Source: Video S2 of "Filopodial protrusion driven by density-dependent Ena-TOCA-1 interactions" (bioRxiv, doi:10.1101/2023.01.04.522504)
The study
The authors culture eye explants from Xenopus embryos on laminin-coated glass, so that retinal ganglion cell axons grow out, and study the membrane adaptor protein TOCA-1 and the actin filament elongator Ena in the axonal growth cones. They ask whether and how these proteins relate to filopodia, the thin actin-rich protrusions of the growth cone.

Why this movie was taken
It is a close-up of part of one living growth cone, used to examine TOCA-1 at the cell edge in relation to edge shape. The cell expresses wild-type TOCA-1 tagged with mNeonGreen (green) and GAP43-RFP, a plasma membrane marker (magenta), both introduced as RNA into the embryo. Single merged two-colour panel, imaged live at the glass surface (TIRF microscope, HILO illumination) at room temperature and de-noised with nd-safir. 30 frames, 2 s apart; the printed clock runs from -30 s to 28 s, with zero set by the authors at a reference event. Scale bar 1 µm.

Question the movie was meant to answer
Where is TOCA-1 at the growth cone edge, how does its distribution change over time, and how, if at all, does this relate to changes in the shape of the edge?

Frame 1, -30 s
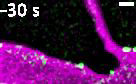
A retinal ganglion cell growth cone steers its axon by extending and retracting its margin. Filopodia, thin protrusions supported by bundled actin, grow as filaments elongate beneath the membrane at their tips. From other work, TOCA-1 binds membrane through its F-BAR domain, binds active Cdc42, and uses its SH3 domain to recruit actin regulators such as N-WASP and Ena. It could therefore couple membrane to actin assembly, although F-BAR proteins are also known for binding inward-curved membrane during endocytosis. The movie tests whether TOCA-1 gathers at the edge before, during or after the edge changes shape, or without any relation to it.

At this point the growth cone already has one filopodium, marked along its shaft by GAP43-RFP with little TOCA-1; its tip is out of view. TOCA-1 is not spread evenly along the margin. It forms a few discrete, bright clusters: one on the gently sloping edge, one in the concave bay beside the filopodium's base, and others on the far side of that base. Fainter puncta lie behind the margin, possibly endocytic sites or vesicles. No finger yet projects from the bright clusters, so TOCA-1 can concentrate at edge without an obvious protrusion; whether these sites will protrude cannot be judged from one frame.

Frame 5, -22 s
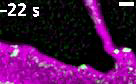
The growth cone keeps remodelling TOCA-1 at its margin, but no new filopodium has formed. The cluster on the sloping edge persists for all 8 s with only small changes in shape and position, so either it is a stable assembly or its molecules are replaced in place. The margin there forms a slight shoulder, too small to call a protrusion. In contrast, the cluster in the bay fades within about 4 s, leaving only weak signal along the bay wall, and the bay narrows slightly as its filopodium-side wall moves in.

Beside the filopodium's base, a faint TOCA-1 spot brightens into a second strong cluster by -26 s, through local recruitment or lateral movement, as the margin beyond rounds off. Farther along the slope, another cluster moves along and then behind the edge while the margin nearby advances modestly; it may be carried by actin flow or internalised. TOCA-1 clusters therefore have different fates, and accumulation alone does not produce immediate protrusion.

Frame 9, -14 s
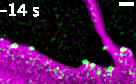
The growth cone is now pushing out its margin beneath one TOCA-1 cluster, although only a small bump has formed. The cluster on the sloping edge stretches along the membrane, separates into two by -18 s, and its brighter part then sits on the bump's crest, a few tenths of a micrometre farther out, while the neighbouring margin dips slightly. TOCA-1 was there before the bump, consistent with recruiting actin assembly, possibly through N-WASP or Ena, neither of which is labelled. This may be an early filopodium or a transient ruffle.

The bay also partly fills as its floor advances, and new TOCA-1 clusters appear on its wall and then its floor. Another spot appears on the existing filopodium's bay side near its base and bulges slightly by -14 s.

TOCA-1 still does not guarantee protrusion: the far-slope cluster is back at the edge by -20 s as its inner signal fades, so the edge pool was not simply lost inward, yet the margin there barely advances.

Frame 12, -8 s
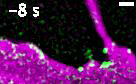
The growth cone appears to be attempting a narrow protrusion from the bump, but has not yet stabilised a filopodium. At -12 s TOCA-1 extends roughly half a micrometre beyond the GAP43-RFP margin, nearly fades by -10 s, then reappears faintly and broken by -8 s. A thin, wavering finger could produce this, with too little membrane signal or movement between the two channel exposures. A bright TOCA-1 patch remains just behind the short, pointed bump but is weakening by -8 s, when a new compact TOCA-1 cluster appears at the bump's foot, where it meets the slope. That cluster may be freshly recruited or may have been displaced sideways from the bump.

On the far slope, TOCA-1 shifts along the edge toward the bump, becoming a broad patch at -10 s and an arc by -8 s, its leading end about 1 µm nearer, as the margin swells into a rounded shoulder. Two TOCA-1 pools now face each other across about 2.4 µm of bare slope. Accumulation and advance are nearly simultaneous at the shoulder, and the outcome is broad, probably actin-driven swelling rather than a finger.

In the bay, clusters rearrange into one elongated patch as the space narrows. The spot near the filopodium's base persists without lengthening, so TOCA-1 enrichment still does not by itself predict a filopodium.

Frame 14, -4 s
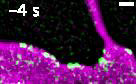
The growth cone is bringing two TOCA-1 pools together along its margin, while abandoning the earlier protrusion: by -6 s the pointed bump collapses to a nearly flat margin, and both its TOCA-1 patch and the faint signal beyond it disappear. Actin support may have failed, but actin is not visible here.

From one side, the cluster at the bump's former foot enlarges by -6 s while shifting about 0.4 µm toward the slope, then spreads into a two-lobed patch about 0.8–1 µm long. From the other, the far-slope arc condenses into one cluster at -6 s, which by -4 s stretches into a string whose centre lies about 0.6 µm farther down the slope. The bare edge between the pools shrinks from about 2.4 µm at -8 s to 0.6 µm. Lateral movement in the plane of the membrane would explain this best, at about 0.2–0.3 µm/s, although loss on one side and recruitment on the other could mimic it at 2 s intervals. The larger patch may also have gained TOCA-1 from the cytosol or the lost bump.

The margin barely advances beneath the two-lobed patch but fills by about 0.3 µm on the slope beneath the string, as the shoulder flattens. In the bay, another patch shifts onto the filopodium-side wall, then becomes rounder. No new filopodium has formed at any of these sites.

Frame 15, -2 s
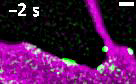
The growth cone now merges the two converging TOCA-1 pools into one continuous edge patch, and the membrane beneath it advances. The two-lobed patch becomes a single elongated one about 1 µm long, its centre about 0.3 µm toward the slope and 0.3 µm farther out, while the near end of the string closes the remaining gap and leaves only a faint TOCA-1 trail leading into the patch. TOCA-1 summed along this stretch of edge stays roughly constant from -6 s while its distribution changes, so coalescence of existing clusters is more likely than recruitment from the cytosol alone. Its outer face lies slightly beyond the GAP43-RFP signal, perhaps because the edge moved between channel exposures. Combining clusters could gather enough actin regulators at one site to start a bundle, but the result is still a broad bulge, not a finger.

Farther up the slope, a few weak TOCA-1 clusters stay behind on the shoulder. The opposite bay wall retreats and its corner deepens; the TOCA-1 patch there breaks up, leaving one cluster in the concave corner and another behind the edge, possibly carried inward by membrane withdrawal. The spot at the filopodium's base enlarges into a small bud, too short to call a filopodium.

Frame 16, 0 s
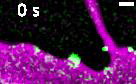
The growth cone is turning the broad bulge into a compact knob, the first step here that could begin a filopodium. The merged TOCA-1 patch shortens along the edge, deepens, and within 2 s pushes about 0.3–0.4 µm farther out while shifting toward the bay. Its outer face still lies beyond the GAP43-RFP margin, as expected if the membrane moves between channel exposures. The knob now holds nearly as much TOCA-1 as the two converging pools together held at -6 s, and they joined by -2 s on a margin that was at most a shallow bulge, so coalescence preceded this protrusion. Probably the gathered TOCA-1 focuses actin assembly at one spot. Membrane pushed out by actin could instead sweep clusters together, but convergence had begun before any knob existed, which weakens that reading.

The rest of the bay withdraws: its floor deepens and its filopodium-side wall retreats, which makes the knob stand out more. TOCA-1 remains at that retreating concave corner, so it is not exclusive to advancing edge. The bud at the filopodium's base narrows into a short TOCA-1-capped stub without lengthening outward.

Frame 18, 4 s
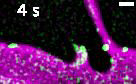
The growth cone has converted the knob into a short finger, a nascent filopodium whose survival is still unknown. Its tip advances about 0.5 µm in 4 s, and the adjoining slope margin also pulls back into a notch by 4 s, so protrusion and withdrawal beside it together shape the finger.

TOCA-1 is no longer a compact cap. By 2 s it splits into lobes with a faint spike toward the slope, and by 4 s it lines the bay-facing side and ends in a forked tip. GAP43-RFP now fills the shaft, confirming a membrane-bound protrusion. Since TOCA-1 gathered before this growth and stays at its tip, it could be supporting filament elongation there, perhaps through Ena; the fork may reflect two competing actin sites. Its presence along the side could also reflect binding to curved membrane.

Elsewhere, the stub rounds up without lengthening, and a new TOCA-1 patch on the far slope produces no protrusion, so enrichment remains insufficient alone.

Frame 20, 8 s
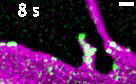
The growth cone is extending its nascent finger into a filopodium, now about 2 µm long from the notch beside it. The tip advances steadily, roughly 0.7 µm in 4 s, a rate compatible with actin elongation, while the slope-side notch deepens slightly and exposes more of the finger. The fork resolves: the slope-side TOCA-1 prong becomes the leading tip, whereas the bay-side prong is left as a side knob. Perhaps only one site retained enough elongation activity, such as Ena could provide.

By 8 s TOCA-1 occupies two pools, a compact tip cap joined by a thin neck to a broad, lumpy accumulation along the shaft. The tip pool fits a role in sustained elongation, but the shaft pool shows that TOCA-1 is not solely a tip protein and may reflect binding to the curved membrane.

At the older filopodium's base, the stub flattens and its TOCA-1 splits across the base, so that bud failed. The far-slope patch persists without a finger.

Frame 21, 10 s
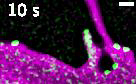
The growth cone is straightening its new finger into a more typical filopodium. The bent, two-pool structure becomes a smoother shaft in 2 s, while the tip advances roughly 0.3 µm and swings a similar distance toward the older filopodium. Stiffening or realignment of an actin bundle could do this, though actin is unlabelled.

TOCA-1 is redistributed with the shape change: the thin neck is gone, and TOCA-1 now runs continuously from the tip down the distal shaft, but becomes patchy toward the base, where GAP43-RFP dominates. It may have moved outward with the growing membrane, or been lost at the base and recruited distally.

The side knob loses its TOCA-1, leaving a membrane shoulder that extends toward the older filopodium. Faint GAP43-RFP nearly bridges the gap, closing off the bay, although contact cannot be distinguished from close approach. TOCA-1 gathers in two compact spots on the bay's concave lining, one newly on its floor, so it still marks inward-curved edge without fingers.

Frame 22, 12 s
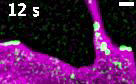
The growth cone has swung its new filopodium sideways against the older one and closed the bay between them. Within 2 s the TOCA-1-capped tip moves about 0.7 µm toward the older shaft and 0.3–0.4 µm outward, while the older shaft barely shifts. The new finger's slope-side wall moves the same way, so the whole finger was displaced. GAP43-RFP now fills the former gap, so adhesion and zippering of the two membranes, perhaps with a thin veil advancing between them, are likely; true fusion cannot be resolved.

TOCA-1 keeps its tip cap, but its continuous shaft coat breaks into beads. Both bay-lining spots vanish, and two strong clusters appear near the junction of the bases. They may be displaced bay or shaft TOCA-1, or new recruitment where the membranes meet.

Elsewhere, TOCA-1 spreads into a line over 1 µm long on the far slope, and the spots beyond the older base join; neither edge grows a finger.

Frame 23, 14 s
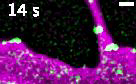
The growth cone has stopped extending its new filopodium as a separate finger and is absorbing it into the side of the older one. The TOCA-1-capped tip moves about 0.25 µm back toward the base and slightly toward the older shaft, and the slope-side wall shifts inward by a similar amount. The joint shaft narrows into one GAP43-RFP profile, consistent with continued zippering, although fusion still cannot be resolved.

TOCA-1 stays as a compact side knob, but the beads behind it nearly vanish. The shaft pool was therefore short-lived, and a bright tip cap does not guarantee elongation. Probably actin assembly there has stalled, or retrograde flow now outpaces it.

The inner pair at the joined bases is replaced by one strong, two-lobed cluster in the concave corner beyond the older base. It could come from that pair, from the spots beyond, or from fresh recruitment. The margin past it fills outward despite losing most TOCA-1. The far-slope line shortens into a compact patch as its edge advances slightly, without a finger.

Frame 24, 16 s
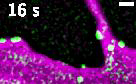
The growth cone continues to withdraw the merged finger, with no renewed outgrowth. The TOCA-1 knob slides another 0.4 µm or so toward the base. Two successive steps back while TOCA-1 stays bright fit retrograde actin flow outpacing assembly, though actin is unlabelled. The slope-side wall also retreats about 0.3 µm toward the older filopodium, whose far side shifts the same way, so the joint shaft is moving sideways rather than only narrowing. The knob now bulges more from its flank.

In the corner beyond the base, the two-lobed TOCA-1 cluster separates. One part stays at the edge as the corner fills outward by 0.2–0.3 µm; the other now lies inside the base, with a line of smaller TOCA-1 spots behind it. Advancing membrane may have left it behind, or the line may mark buried membrane where the fingers joined, or endocytic sites.

A small TOCA-1 spot brightens on the notch floor, and the far-slope patch divides in two; neither forms a finger.

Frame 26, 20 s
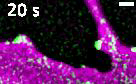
The growth cone is still pulling its merged finger back. The TOCA-1 knob slides about 0.35 µm toward the base by 18 s and another 0.3 µm by 20 s, as retrograde actin flow or retraction would do. Meanwhile the wall below it withdraws about 0.5 µm and the notch floor deepens into a rounded recess. The knob now caps a blunt side projection, made prominent largely by withdrawal beneath it rather than new outgrowth. Persistent TOCA-1 therefore does not mean elongation.

The compact cluster inside the base lasts until 18 s, then gives way to a beaded line up the shaft, probably by breaking up or regrouping. The edge cluster beyond the base shifts about 0.8 µm along the margin as the corner fills.

On the far slope, one TOCA-1 patch weakens, while its neighbour enlarges and the shoulder beneath swells into a bump 0.2–0.3 µm high. Enrichment again precedes local advance, consistent with actin recruitment, but no finger has formed.

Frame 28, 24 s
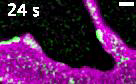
The growth cone is smoothing away what remained of its new finger: by 24 s the blunt side projection has been drawn into the joint shaft, leaving an almost straight flank and opening the recess beneath it. The TOCA-1 knob first flattens into a strip nearly 1 µm long, then condenses into an oval farther out along the flank. Its centre ends about 0.6 µm distal to its 20 s position, so retrograde flow alone cannot explain its movement; TOCA-1 may have redistributed along the membrane or rebound there as the corner collapsed. TOCA-1 beads also line more of the distal shaft, while those inside its base scatter.

On the far slope, the patch divides into a line over 1 µm long on the flatter edge and a second band along the bump's bay-facing side. That side advances about 0.3 µm and the crest becomes more pointed, consistent with local actin assembly, but not yet a filopodium. The recess-floor spot brightens briefly, then vanishes without protruding.

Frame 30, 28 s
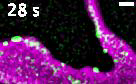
The growth cone ends the movie without a second filopodium: the pointed bump on the far slope broadens into a rounded shoulder. Its crest drops by about 0.2 µm while its bay-facing side advances by 0.3–0.4 µm, so actin-driven protrusion, if responsible, is spread along the edge. TOCA-1 on the flatter edge condenses from a line into an oval and a separate spot, while the bump's band breaks into beads slightly behind the GAP43-RFP rim, perhaps left behind as membrane advanced.

On the joint shaft's flank, the TOCA-1 oval splits by 26 s, with a faint spike outward, but becomes a strip by 28 s without a finger. New TOCA-1 spots dot the lower flank and the recess lining, again including concave edge.

Across the movie, the one clear finger followed two TOCA-1 pools that converged along the edge from -8 s and merged by -2 s, and TOCA-1 then stayed at its tip, supporting a role in initiation. Clusters elsewhere, and persistence during withdrawal, show that enrichment alone is insufficient; coalescence may be what set this site apart, but one event cannot show that, and causation remains untested here.

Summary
The growth cone constantly reshapes its margin, probably through actin assembly and retrograde flow, while TOCA-1 forms clusters at the membrane that appear, move, merge and disperse within seconds. From other work, TOCA-1 links membrane and active Cdc42 to N-WASP and Ena (PMC4919469, PMC7980258).

From -30 s, TOCA-1 clusters sit on a margin that bears one older filopodium. A narrow protrusion starts under one cluster by about -14 s and collapses by -6 s, losing its TOCA-1. Two other pools then approach each other along the edge, one from the far slope and one from the foot of the lost bump: the gap between them shrinks from about 2.4 µm at -8 s to 0.6 µm at -4 s, and they merge into a patch about 1 µm long by -2 s. The patch compacts into a knob at 0 s, which grows into a finger about 2 µm long by 8 s, with TOCA-1 at its tip and along its shaft. At 10–12 s the finger swings against the older filopodium. From 14 s it merges into that shaft and withdraws, and its side projection is gone by 24 s. The far slope forms only shoulders and one short, briefly pointed bump.

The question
The movie answers this partly. TOCA-1 lies in discrete clusters at the edge that shift laterally. For the one clear finger, two pools coalesce first (-8 to -2 s), the knob follows at 0 s at the site of merger, and TOCA-1 then stays at the tip and shaft during growth (2–10 s). This order supports a role in initiation, with coalescence as a possible trigger.

The link is not strict. Clusters at -30 s, on the far slope and in the concave bay make no finger, and the tip cluster stays bright during withdrawal (14–20 s). Enrichment is therefore insufficient alone. With one finger, no actin or Ena label and no perturbation, this movie cannot show that TOCA-1 is necessary or causal. Companion movies fit the idea: Ena overlaps TOCA-1 at edge and tips, and TOCA-1 with a mutated SH3 domain is largely diffuse, with few bright edge clusters.

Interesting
1. Two TOCA-1 pools converge before the finger. Summed TOCA-1 along that edge stays roughly constant from -6 to 0 s, favouring merger over recruitment alone; I am fairly confident of the convergence, less so that the same molecules moved. Myosin X puncta also move laterally and fuse before filopodia form (PMC5651867). Faster imaging, single-molecule tracking or photoconverting one cluster would test it, and scoring many filopodia would show whether merger predicts initiation.

2. The new finger swings sideways and joins the older filopodium (10–14 s). Zippering by adhesion could let a growth cone merge or thicken filopodia. I am fairly confident of the merger, but not of its mechanism. Labelling the actin bundles, super-resolution imaging and blocking adhesion molecules would test it.

3. The TOCA-1 cap outlasts elongation, sliding toward the base at roughly 0.15–0.2 µm/s (14–20 s). It may ride retrograde flow, but its later distal shift (by 24 s) argues that flow is not the whole explanation, so confidence is moderate to low. Imaging TOCA-1 with Ena and actin speckles, with myosin inhibited, would test it.

4. TOCA-1 repeatedly marks concave edge, as in the bay at -30 and 8 s and the recess at 28 s. It could sense curvature or mark endocytic sites. The pattern is clear, but its meaning is uncertain. F-BAR mutants, clathrin or dynamin co-imaging, and quantified curvature would separate these possibilities.

